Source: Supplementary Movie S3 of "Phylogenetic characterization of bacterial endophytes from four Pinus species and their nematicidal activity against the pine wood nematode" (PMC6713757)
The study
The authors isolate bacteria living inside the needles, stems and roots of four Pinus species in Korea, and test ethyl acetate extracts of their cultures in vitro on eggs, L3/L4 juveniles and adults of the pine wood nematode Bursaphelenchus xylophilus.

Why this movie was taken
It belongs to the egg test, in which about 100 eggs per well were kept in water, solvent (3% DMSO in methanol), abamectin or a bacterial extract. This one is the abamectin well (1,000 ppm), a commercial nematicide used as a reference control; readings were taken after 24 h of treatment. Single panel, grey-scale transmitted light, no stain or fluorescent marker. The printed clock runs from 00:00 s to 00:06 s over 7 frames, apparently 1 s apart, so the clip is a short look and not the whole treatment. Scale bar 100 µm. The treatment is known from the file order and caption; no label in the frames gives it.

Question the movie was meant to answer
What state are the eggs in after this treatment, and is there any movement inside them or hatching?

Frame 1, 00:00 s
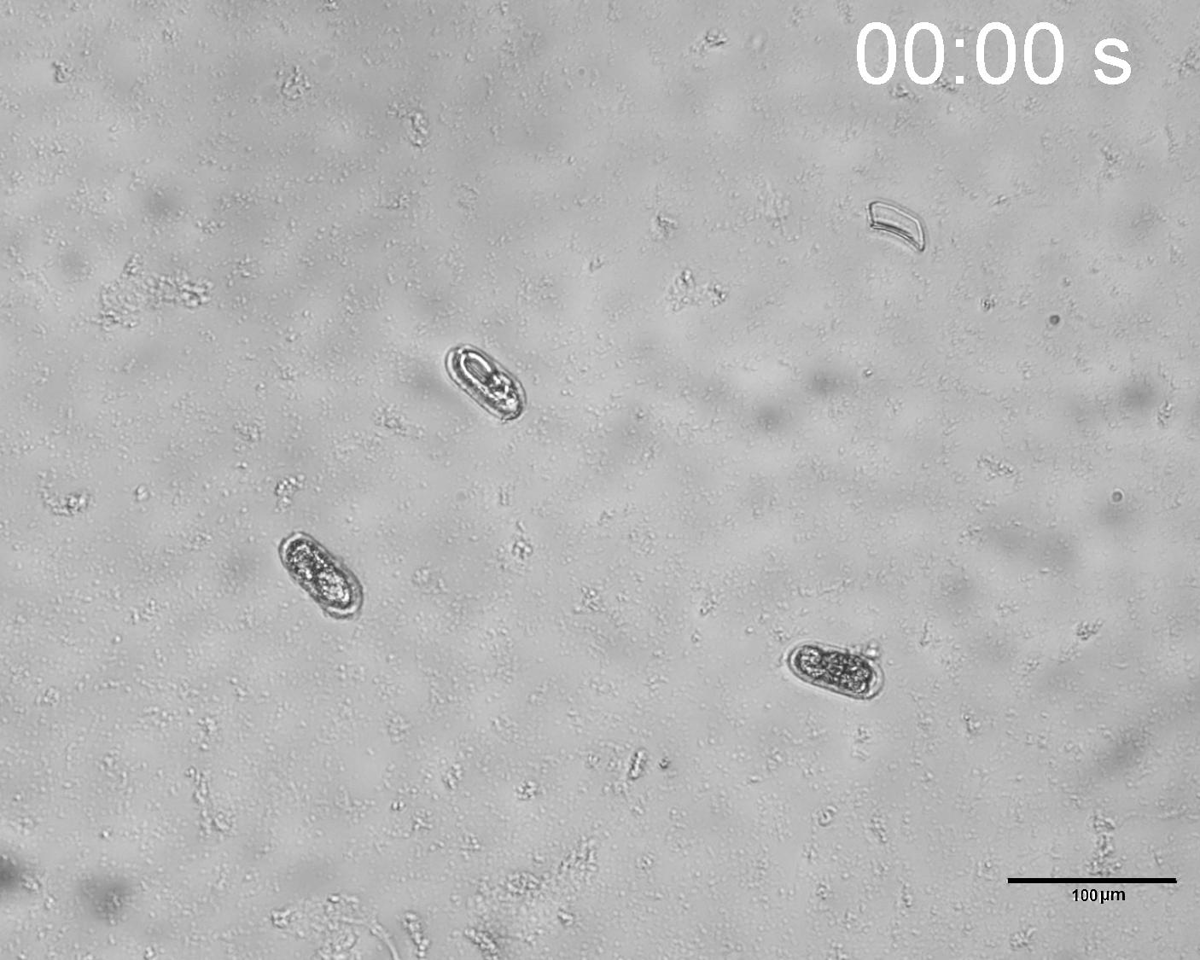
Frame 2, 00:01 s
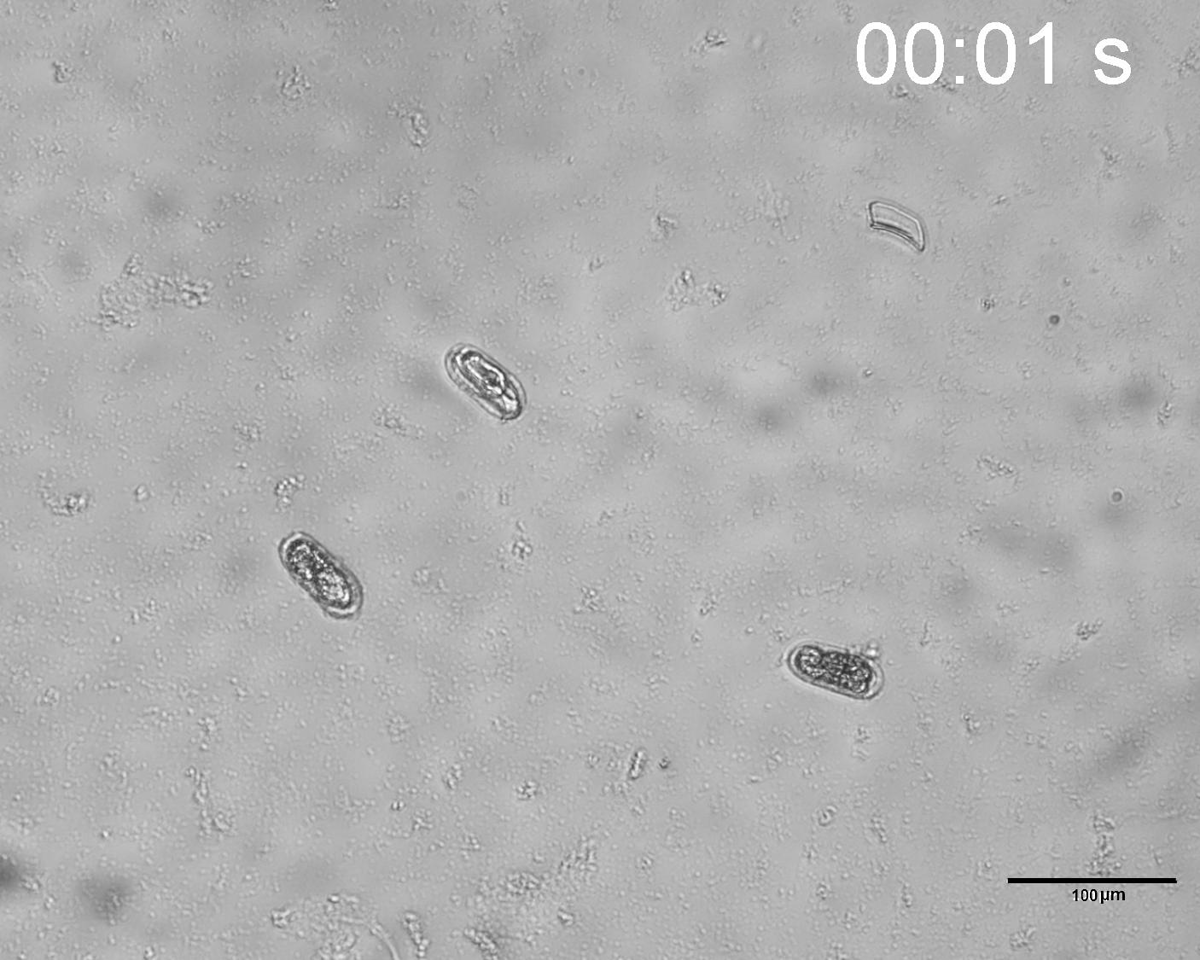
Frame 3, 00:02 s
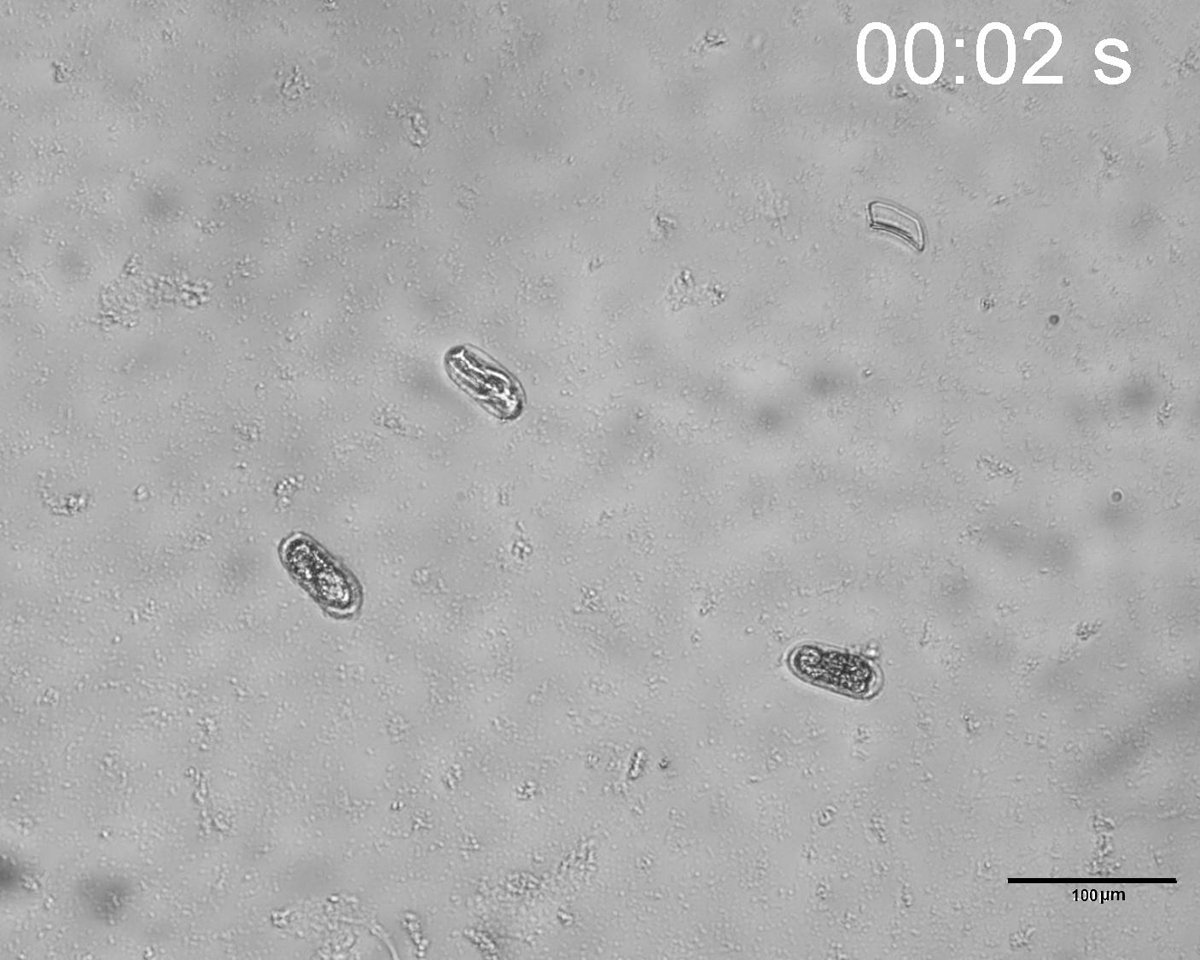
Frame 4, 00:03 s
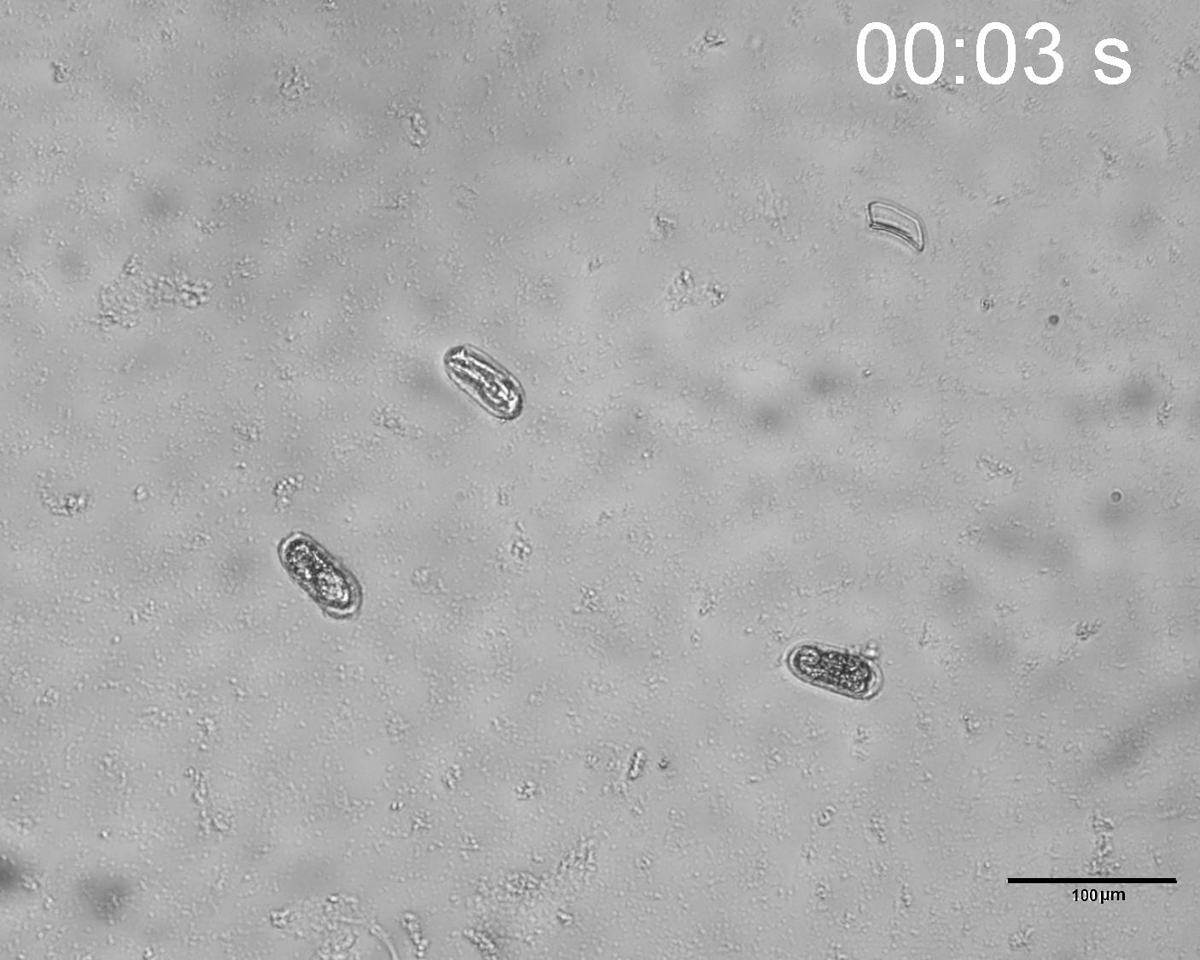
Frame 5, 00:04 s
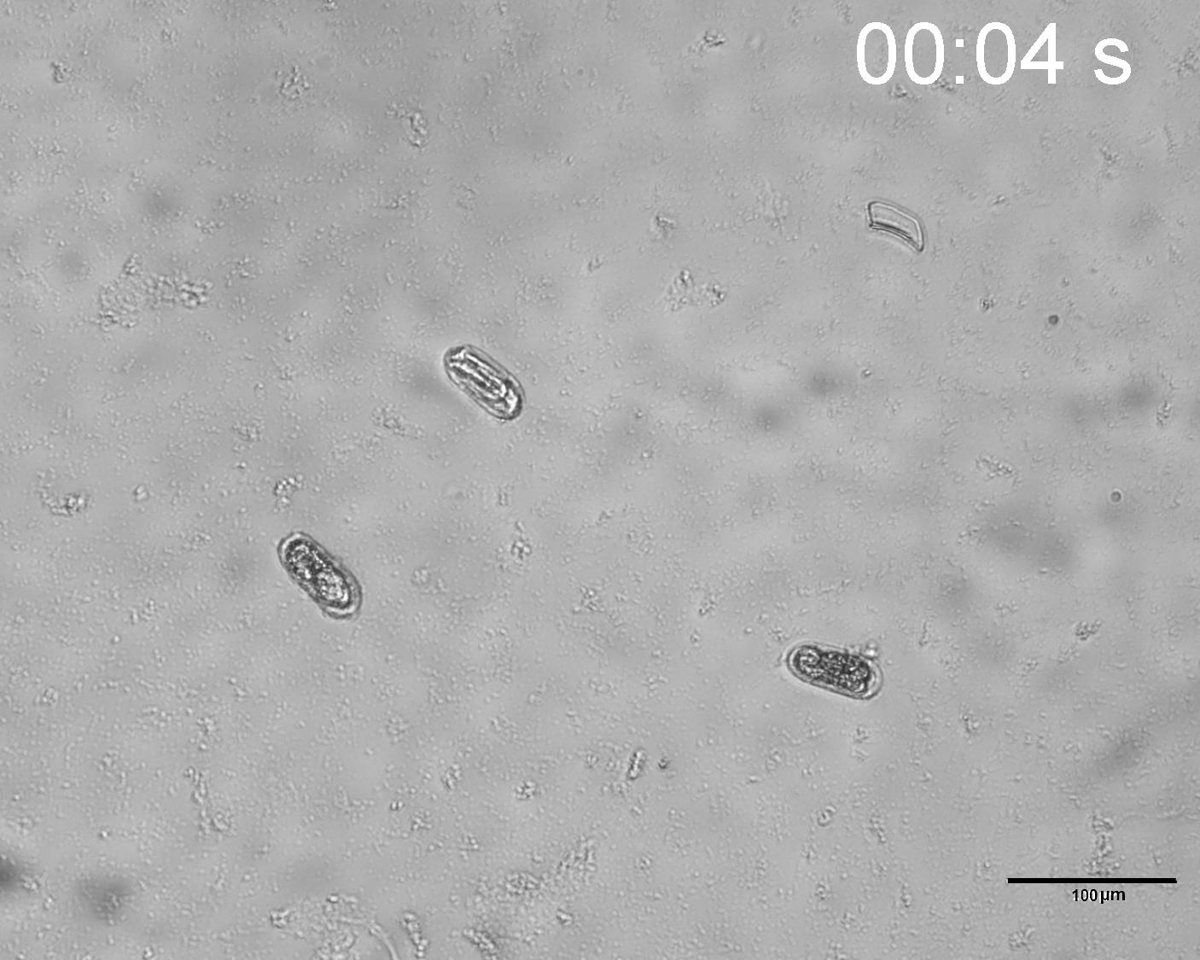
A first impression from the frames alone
An unhatched worm keeps bending inside its shell in nominally 1,000 ppm abamectin. Seen: the smooth loop at one end is replaced by narrow folds (frames 1-3), these straighten into parallel folds (frame 4), and an inner turn forms near the opposite end (frame 5), while the shell and surroundings stay in place. Known: abamectin opens glutamate-gated chloride channels and should silence nerve and muscle. The worm is therefore alive and not fully paralysed, which does not fit a simple caption of arrested embryos. Inference: too little drug may have passed the shell and permeability barrier, or this stage or individual may be insensitive. Light-evoked movement is also possible. The movie cannot choose between these.

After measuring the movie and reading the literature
One unhatched worm still moves in abamectin
In a six-second clip labelled as pine wood nematode eggs in a high dose of the nerve poison abamectin, one of the three eggs in focus holds a worm that folds and turns inside its shell, although the caption calls the embryos arrested; why it still moves was not tested.

What could not be tested comes first: the exposure time, the drug level inside the egg, the shell's permeability and the egg's later fate are all unknown, so the cause of the movement is inference.

What is seen is solid but small. In the paper's only abamectin egg movie, 1 of 3 focused eggs contains a living worm. It loops at one end, refolds within two seconds, lies in parallel folds and then turns at the other end, inside a shell that does not move. After drift correction its contents change by 0.36-0.74 in each of the first four intervals and 0.07-0.12 in the last two; 2 of 3 eggs and the debris stay at 0.005-0.019. The 6 control eggs give 0.03-0.55, pauses included. The worm is therefore no weaker than controls for most of the clip, and quieter at its end.

The first reader was right that the worm is alive and not fully paralysed, and that this does not fit the caption for this egg. The two still eggs do fit it. The conflict is also smaller than it sounds, because the paper reports 30-31% hatching in abamectin, so some embryos must have survived. What the paper leaves out is the moving neighbour: Fig 5C is a crop of the still, dark egg from the same field. In the Bacillus extract movie, 2 of 5 eggs move despite the caption, and one of them appears to be the egg in Fig 5E. Hatching was the only egg endpoint.

Too little dissolved drug reaching this embryo is the likeliest cause, at about 55%. Eggshells of C. elegans exclude small molecules, juveniles in abamectin look still by eye, and in this species a hundredth of the nominal dose gave 44% hatch. Against it, abamectin plainly lowers hatching, so it reaches some eggs. Filming time is the main rival: the water movie is captioned as 24 h with complete hatching but has four focused unhatched eggs, one resembling the '0 h' inset of Fig 5A. Early worm embryos also move without normal synaptic release in C. elegans. Individual insensitivity and light are untested.

Partial inhibition of hatching by abamectin is known here and in other nematodes. What is left as new is one filmed example showing that, in this clip, an unhatched egg under the abamectin label is not an arrested one. A decisive test would time-stamp exposure, score movement in many unhatched eggs and compare intact with permeabilised shells.

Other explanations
1. Filmed early, or time label wrong (about 20%). For: S1 is captioned '24 h, 100% hatched' but has 4 focused unhatched moving eggs, and the Fig 5A '0 h' inset looks like the upper-right egg of S1 frame 1 (match by eye only). Against: the Fig 5 legend says pictures were taken at 24 h and the Fig 5C abamectin egg is from this field; an out-of-focus worm-like object in S1 frame 1 shows that a worm was present there.
2. Movement not needing the drug's target (about 15%). In C. elegans early embryo movement is indistinguishable in unc-13 mutants and subtle muscle movement persists later. Against: late unc-13 embryos are strongly impaired and this worm looks late-stage; its age is unknown.
3. Individual insensitivity (about 5%): untested.
4. Light-evoked movement as the sole cause (about 4%): untested; the fall after frame 4 fits but control eggs pause too (0.078 in S1, 0.03 in S2).
5. Drift, focus, duplicated frames or passive shaking (about 1%): tested and excluded.

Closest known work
Nearest, opened (passages): PMC5533787, same species, abamectin 10 ug/ml lowers 24 h hatch to 44% against 91%. Same: partial effect on eggs. Differs: no in-shell movement in the passages read. Left as new: a single filmed example of a moving unhatched embryo under the abamectin label.
Others opened (passages): PMC7020153, potato cyst nematode, about 50% less hatch at 9 ug/ml for 24 h, unhatched eggs counted as dead; PMC10390523, root-knot nematode, hatching reduced with LC50 about 13 ug/ml for the best formulations; PMC3173474, C. elegans eggshell excludes small molecules; PMC9448323, early C. elegans embryo motion largely independent of UNC-13 synaptic release. Abstract only: PMC10042841, Toxocara larvae keep moving in ivermectin, efflux implicated; hatched larvae, not eggs.

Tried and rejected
Drift, brightness change, duplicated frames and passive shaking: measured, rejected. Slow motion of the right dark egg: change too close to still objects (0.043 against 0.021-0.035 in S4 eggs). Decline after frame 4 as paralysis setting in: not supported, control eggs also pause. Matching the Fig 5B inset to S2: not achieved, orientation differs. First zooms were mis-cropped and replaced by checks. Literature searches gave no report of in-egg movement under a macrocyclic lactone; the search covers titles and abstracts of openly licensed papers only.

